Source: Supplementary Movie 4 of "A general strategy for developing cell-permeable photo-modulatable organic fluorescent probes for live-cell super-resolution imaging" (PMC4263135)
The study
The authors link a cell-penetrating peptide to a dye and a recognition unit that cannot enter cells alone, and test whether such probes can be used for single-molecule localization microscopy in living cells.

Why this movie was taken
It is a time-lapse test of the actin probe. Live BSC-1 cells (African green monkey kidney) were incubated for 30 min with 15 µM probe 3: the F-actin-binding peptide Lifeact, the cell-penetrating peptide and a photo-activatable rhodamine B. No genetic manipulation is mentioned for these cells. Single panel; the signal reports localized probe molecules, meant to mark endogenous F-actin. The colour scale (black, red, yellow, white) is not explained, but probably follows signal density. The caption says the movie concerns filopodia; no structure is labelled in the frames. Each image is reconstructed from 1,000 camera frames taken at 100 Hz with 561 nm light on a TIRF microscope, so each covers 10 s. Six images, printed clock 0 to 50 sec. Scale bar 2 µm.

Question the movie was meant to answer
Do the labelled actin structures change in shape, position or brightness over this time, and if so, where and how?

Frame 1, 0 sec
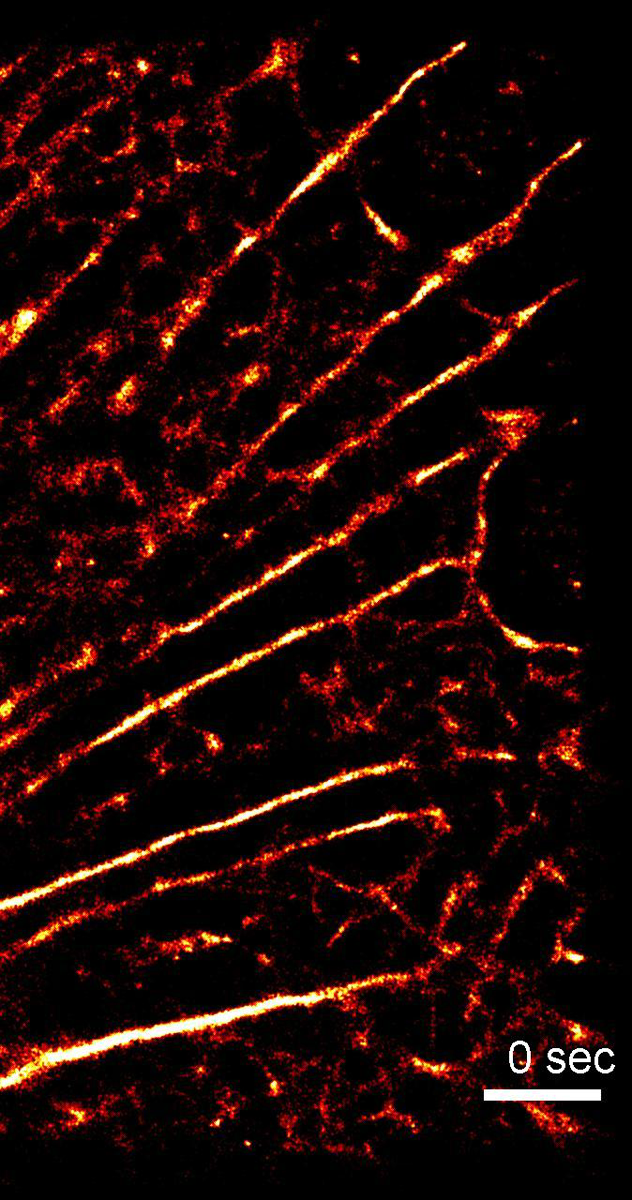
The actin cytoskeleton at the basal surface of this BSC-1 cell is organized mainly as long, roughly parallel bundles, several micrometres long and about 110–190 nm in apparent width. The Lifeact probe marks endogenous F-actin, and TIRF restricts the view to filaments near the coverslip.

In other cells, filopodia are bundles of parallel filaments that lengthen when assembly at the tip outpaces retrograde flow and shorten when flow or disassembly wins. Stress fibres also contain myosin II and pull on adhesions, so they usually change more slowly. The caption points to filopodia, and three bundles that run out past the cell margin into nearly empty space could be filopodia or retraction fibres. Each projects at least about 1.4–3.4 µm, but all three stop at the straight border where all signal ends, so their true tips are probably out of view. Bundles running deeper could be filopodial roots or stress fibres; shape alone cannot decide.

Finer, patchy actin lies between the bundles. A long concave strand meets the end of one bundle, and shorter, fainter arcs lie between the projecting bundles. Together they are probably a scalloped cell margin held between anchored points, where line tension bows the edge inward.

The test is whether these structures shift, bend or remodel over 50 s. This first image sums 10 s, so it sets a baseline but shows no direction of movement. Uneven signal along a bundle may reflect filament density or chance sampling of probe molecules.

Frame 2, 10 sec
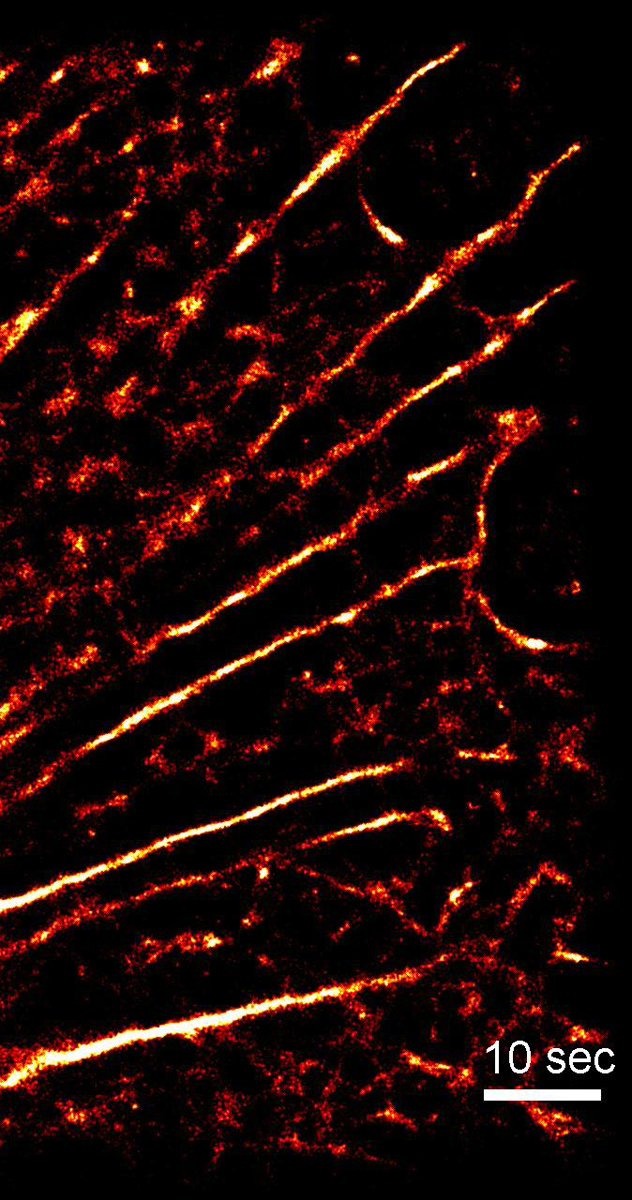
The long actin bundles held their course over this interval, with no sideways shift beyond a few tens of nanometres. The pattern of dense knots along the three projecting bundles also moved by no more than about 50 nm. Actin in HeLa filopodia or retraction fibres flows inward at about 2.5 µm/min (PMC2518865), which would carry such knots roughly 400 nm in 10 s. Flow that fast is therefore not carrying these knots; the bundles may be anchored, stable fibres. Growth or retraction at the tips cannot be judged, because the bundles reach the border of the recorded area.

The finer actin between the bundles changed more: one patch lost a side arm, another became denser, and the inner part of one bundle now has a gap. Fast turnover of short, branched filaments could do this, but so could chance sampling of few probe molecules, so I would not call the gap a break.

The concave strand kept its curvature, consistent with a steady tension. The upper stretch of the shorter arc beside the uppermost bundle is sampled slightly better than before, supporting the idea of a cell margin bowed inward between bundles.

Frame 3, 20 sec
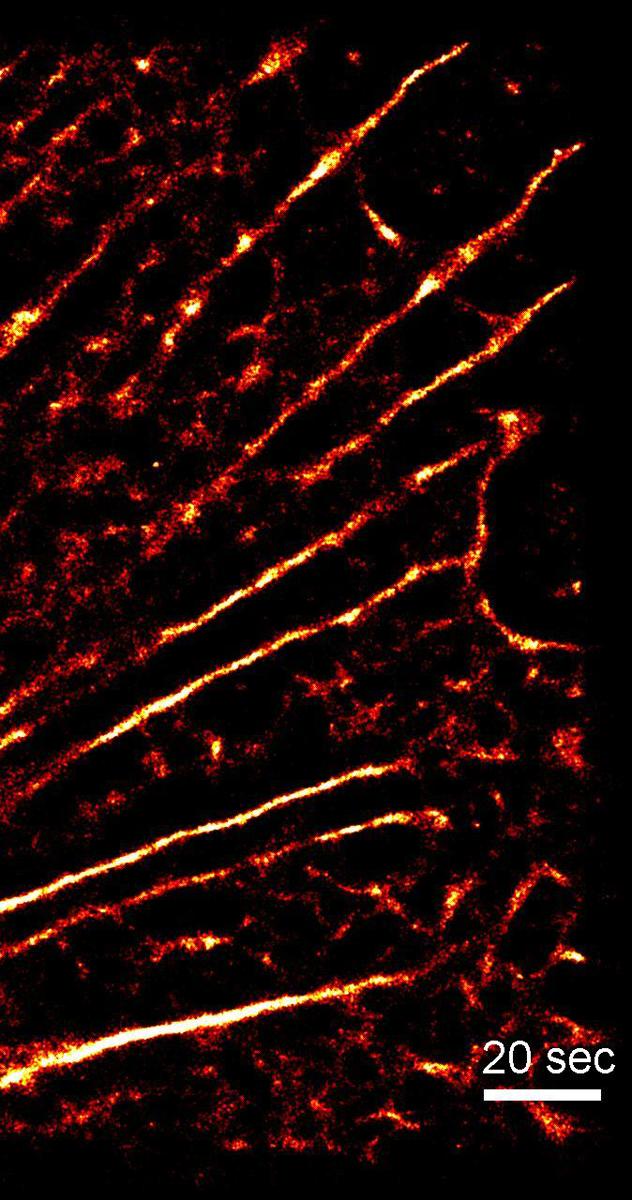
The long bundles still show no measurable shift along or across their axes. The outer dense knots on the uppermost bundle stay within a few tens of nanometres. Flow of about 1 µm/min should have carried them roughly 170 nm inward in this interval alone. Their persistence therefore weakens the idea of rapid treadmilling and favours anchored, slowly exchanging bundles. A knot fixed by adhesion or closeness to the coverslip could still hide flow.

The break in the inner part of the second bundle is bridged again, and a sparse stretch of a lower bundle is filled further, which fits uneven sampling of continuous filaments better than severing and repair. The outer end of the bundle below the three projecting ones now appears to reach nearly to the concave margin, but growth and better sampling look alike here.

Farther inside the cell, the outer part of one weakly labelled strand is now denser along a second course, about half a micrometre aside. Part of the earlier course still carries signal, so a fork or a neighbouring filament, newly sampled, fits better than a strand that swung across. The concave margin keeps its curve, so its tension is probably steady.

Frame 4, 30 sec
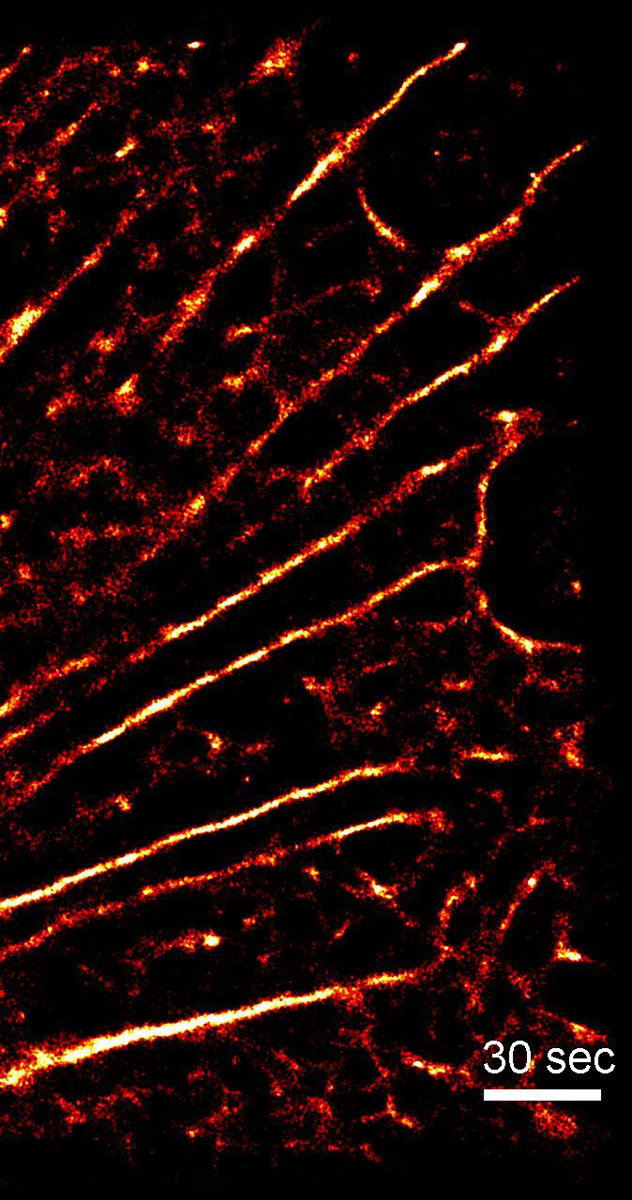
The long bundles remain the stable part of this actin system. They keep their course, and the outer dense knots on the uppermost bundle have not been carried inward, so there is still no sign of fast retrograde flow. Farther in on that bundle, two separate knots have evened out into a more continuous stretch, and the innermost has lost about half its density. The same knot was also sparse at 10 s and dense again at 20 s, so uneven probe sampling is more likely than lasting filament redistribution, and these inner knots are weaker landmarks than the outer ones.

The finer cortical actin again differs more. A thin strand between the first two bundles, barely traced before, is now nearly continuous. It is probably an existing filament or small bundle sampled better, though new assembly is possible. The weak strand deeper inside now carries similar signal along both of its courses, which argues for two filaments or a fork rather than one strand that swung.

The concave margin holds its curve to within tens of nanometres, as expected if tension and anchorage remain balanced.

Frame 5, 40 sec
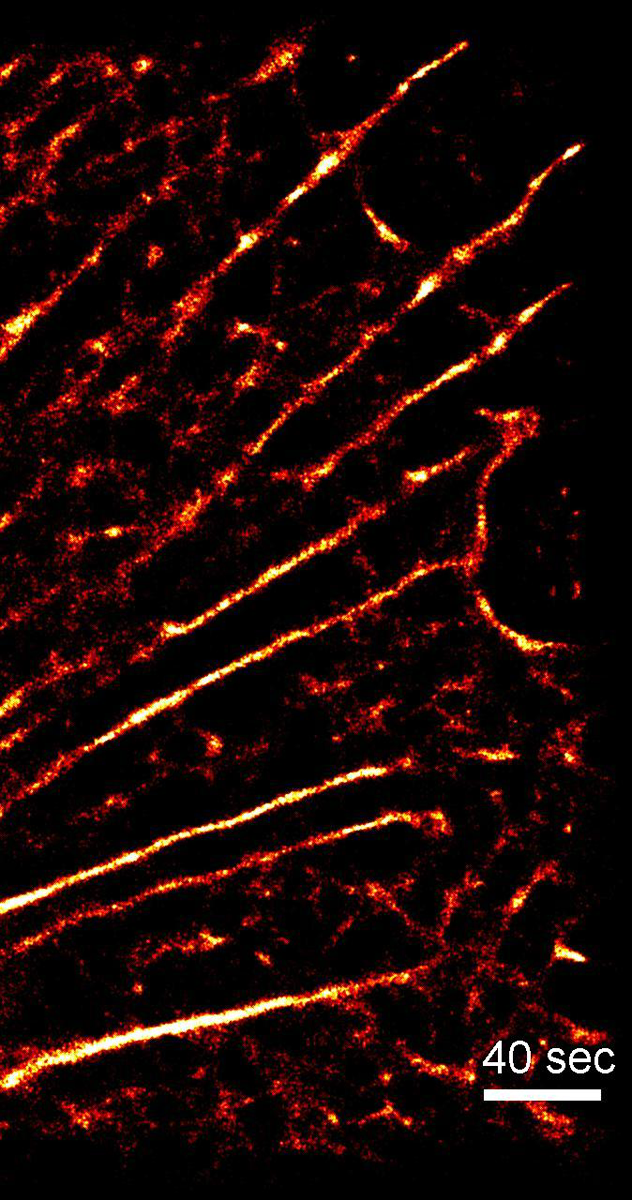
The long actin bundles still behave as a stable scaffold, while density along them fluctuates. On the uppermost bundle, the dense segment just inside the margin is now divided by a sparser stretch into two knots. Farther in, the stretch that evened out by 30 s stays fairly even, with only a faint separation. The knot between these regions stays within about 50 nm, arguing against fast retrograde flow there. The new division is therefore better read as uneven sampling or local redistribution than as transport.

The third projecting bundle is sparser at its outermost end, but that end lies at the border of the recorded area, so fading there is not evidence of retraction. The bundle below it again has a gap, as it did before 30 s, and the inner gap in the second bundle has also reopened. I would not call either severing: both gaps have already been seen bridged.

The finer cortical actin differs more. A compact patch near the upper inner bundle is now only weakly detected, and small patches between the first two bundles have changed shape, perhaps through branched-filament turnover. The thin strand there has faded along the same course, which weakens the idea of lasting new assembly. The concave margin keeps its curve, so its anchors probably still hold.

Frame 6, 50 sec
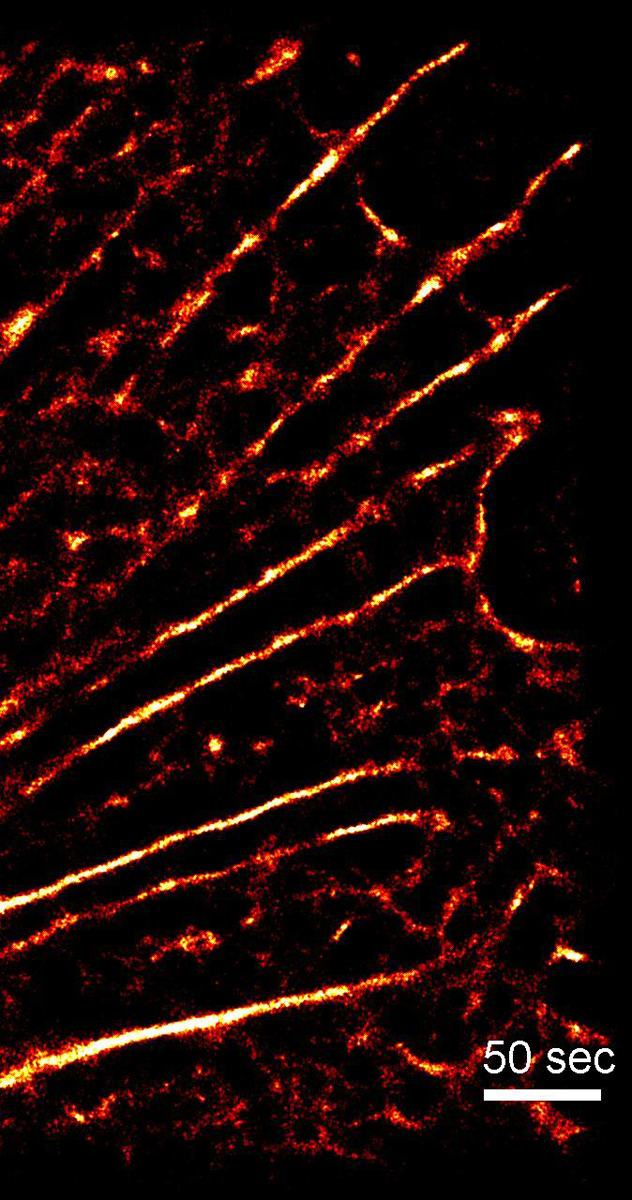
Over these 50 s the long actin bundles behave as a maintained scaffold. The knot patterns along the three projecting bundles lie within about 50 nm of where they began, whereas inward flow at 1 µm/min would by now have totalled about 0.8 µm. A knot on the inner part of the second bundle also keeps its place to within about 0.1 µm. Anchored bundles with slow filament exchange fit best, but whether they are filopodia or retraction fibres remains open, and their tips are probably out of view.

The divided dense segment on the uppermost bundle has largely filled in again, so its split was not a lasting rearrangement. A deeper bundle that seemed to end in a blunt knot now continues inward along its earlier sparse course, probably better sampling rather than growth. The gap farther out on that bundle persists.

The finer cortical actin again differs more: two neighbouring patches swap relative density and a thin looping link appears, through turnover or sampling. The compact patch that had nearly disappeared at 40 s is detected again in the same place, which favours sampling of a persisting structure.

The concave margin holds. The faint arc on the other side of the uppermost bundle, traced sparsely from the start, is now at its most continuous, supporting a membrane edge bowed between bundles.

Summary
Actin filaments at the base of this BSC-1 cell form two structural levels: long, roughly parallel bundles and a finer, patchy cortex between them. Filopodial bundles in other cells change length when tip assembly and retrograde flow or disassembly fall out of balance, whereas retraction fibres and stress fibres are held by adhesions and usually change slowly.

Three bundles run at least about 1.4–3.4 µm beyond a scalloped strand that is probably the cell margin. They all end at the straight border of the recorded area, so their tips are probably out of view and tip growth or retraction was not tested.

From 0 to 50 s the bundles kept their course, with sideways shifts below about 35 nm. Knot patterns along the projecting bundles moved by about 50 nm or less, which argues against transport of these knots at 1 µm/min or at the 2.5 µm/min measured in HeLa protrusions (PMC2518865). Several gaps were seen bridged in some images and open in others, so sparse sampling explains them better than severing.

Cortical patches differed from image to image, but their overall pattern was kept. The concave strand held its curve within about 15 nm, consistent with steady tension between anchored points.

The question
The movie answers partly. For the long bundles, shape and position are maintained in the parts that can be seen. Brightness varies along them: a dense segment on the uppermost bundle divided at 40 s and largely filled in by 50 s, so such changes can reverse without lasting rearrangement.

For the finer actin, patches and thin links vary more between images, but images 50 s apart resemble each other almost as well as images 10 s apart (correlation about 0.88 against 0.90). Most of the variation therefore does not accumulate, which points mainly to chance sampling, with a small lasting change that could be turnover.

Slow exchange within bundles would be invisible, and the bundles cannot be confirmed as filopodia. The probe could also stabilize filaments: expressed Lifeact alters stress fibres in a dose-dependent way, probably by reducing cofilin binding (PMC6397297).

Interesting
1. One bundle meets the concave margin at its innermost point throughout. It may pull the margin inward, or simply end where the membrane is anchored. Confidence that they meet is high, but low for pulling. Cutting the bundle with a laser should let the margin relax outward if it pulls; myosin II inhibition is a second test.

2. Dense knots on the uppermost bundle lie about 1.4–2 µm apart, and the outer ones recur in the same places. They could be adhesions, crosslinker-rich sites or overlapping filaments. Confidence is moderate that they are real, and low for their identity. Co-imaging paxillin and α-actinin, with photobleaching of actin, would distinguish fixed sites from slow filament exchange.

3. Each of the three projecting bundles is densest within roughly half a micrometre of where the margin arcs meet it. This may be a reinforced root: in other cells α-actinin is concentrated in the proximal part of stationary filopodia (PMC2910478). It may also be where the membrane lies closest to the coverslip. Confidence is moderate for the position and low for the cause. α-Actinin and fascin staining, plus a wider field that includes the tips, would test this.

